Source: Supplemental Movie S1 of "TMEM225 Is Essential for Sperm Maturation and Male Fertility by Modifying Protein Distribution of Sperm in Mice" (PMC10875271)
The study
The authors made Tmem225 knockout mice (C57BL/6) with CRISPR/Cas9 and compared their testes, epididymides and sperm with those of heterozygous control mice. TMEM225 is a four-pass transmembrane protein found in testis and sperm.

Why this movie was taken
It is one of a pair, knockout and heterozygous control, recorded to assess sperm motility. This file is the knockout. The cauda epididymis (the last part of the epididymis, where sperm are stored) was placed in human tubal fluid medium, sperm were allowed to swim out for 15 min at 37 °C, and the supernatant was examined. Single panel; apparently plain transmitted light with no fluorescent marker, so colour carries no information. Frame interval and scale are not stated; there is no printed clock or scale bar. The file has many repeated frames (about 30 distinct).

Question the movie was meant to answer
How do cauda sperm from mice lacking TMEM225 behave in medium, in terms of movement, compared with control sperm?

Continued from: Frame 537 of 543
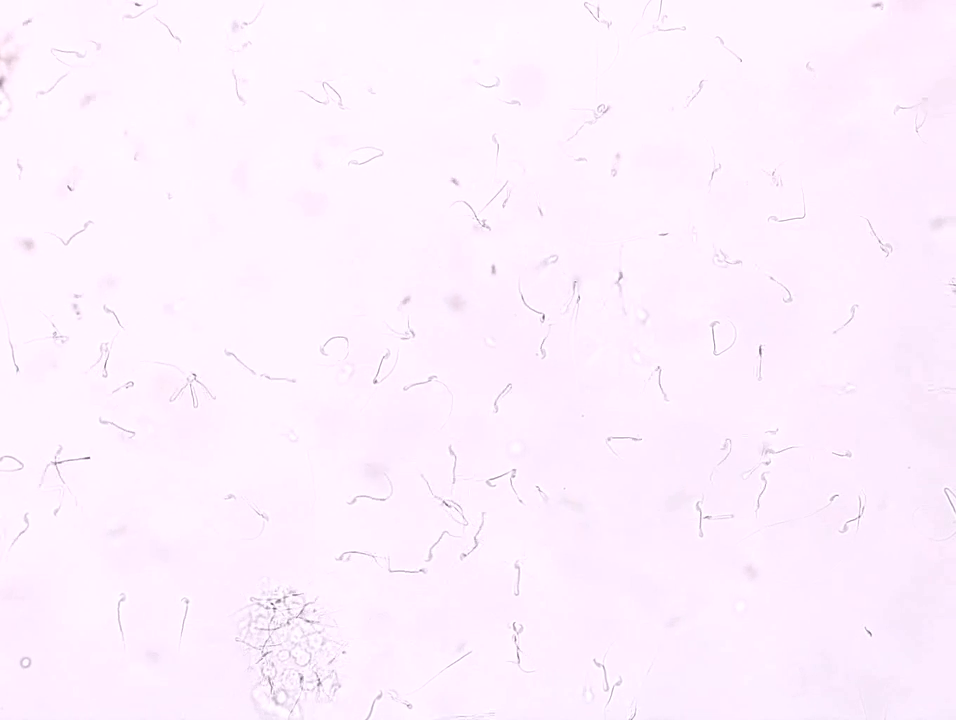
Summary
A mouse sperm moves when dyneins slide axonemal doublets and bend its flagellum; thrust requires that bend to travel along a well-aligned tail. From frame 225 (real times are unknown), many knockout sperm carry sharp angles or hairpins, probably at the midpiece–principal piece junction, among straighter cells. Motors still work in both forms: tails arch and straighten, and folded cells pivot about nearly fixed heads. One closed hairpin turns more than twice about its head between 225 and 537, in the same overall sense. The D-shaped cell, the T-pair's hairpin and a far-left tail loop last throughout, so they are not beat phases. Between 517 and 537 one kink opens from about 35 to 125 degrees and closes again, like a hinge. A few cells travel: a hairpin sperm advances fold first from 225 to about 294, and an extended sperm swims head first, with a pause, from about 485 until it reaches the field edge near 537. Both oppose a slow general drift.

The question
This movie answers in large part. Cauda sperm lacking TMEM225 are not uniformly immotile: many bend or swing their tails, but most followed cells only turn about stuck heads, and many tails are folded. Progressive swimming exists but is rare, and one folded swimmer moves backward. Many slow displacements are drift. In the paired heterozygous movie, most tails curve smoothly and only a few are sharply folded; straight tracks have a median of about 1.9 pixels per frame, against about 1.0 here, and fast straight tracks are far commoner. That supports poorer progression and more folding without TMEM225. One movie per genotype, an unknown frame interval, and tracking that misses the fastest cells and includes drift make this a comparison, not a measured effect.

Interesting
First, folded tails still move, one bend opens and closes (517–537), and a hairpin can swim fold first. The junction may be compliant and redirect thrust backward. I am confident of the movement, less of the hinge. Backward-swimming hairpin sperm with retained cytoplasmic droplets are known in Odf4-null mice (PMC9941515), and a junction defect near the annulus gives hairpins in Ttc6-null mice (PMC10453820). A round body at one kink (507–537) may be such a droplet. Electron microscopy of the annulus and droplet would test it.

Second, folding may reflect poor volume regulation, which angulates sperm lacking LRRC8A (PMC6066314). This is a guess, since the movie shows no onset. Comparing caput and cauda sperm at different osmolalities, and demembranating folded cells to see whether they straighten, would separate swelling from a structural defect.

Third, several hairpin sperm stay gathered by their heads in a fan (225–537). Persistence is clear; head-to-head adhesion is moderately likely, but shared attachment to debris or glass is possible. Altered surface proteins from incomplete maturation could cause it. Counting clusters in control and knockout samples on non-stick slides, with lectin labelling of the head surface, would test this.

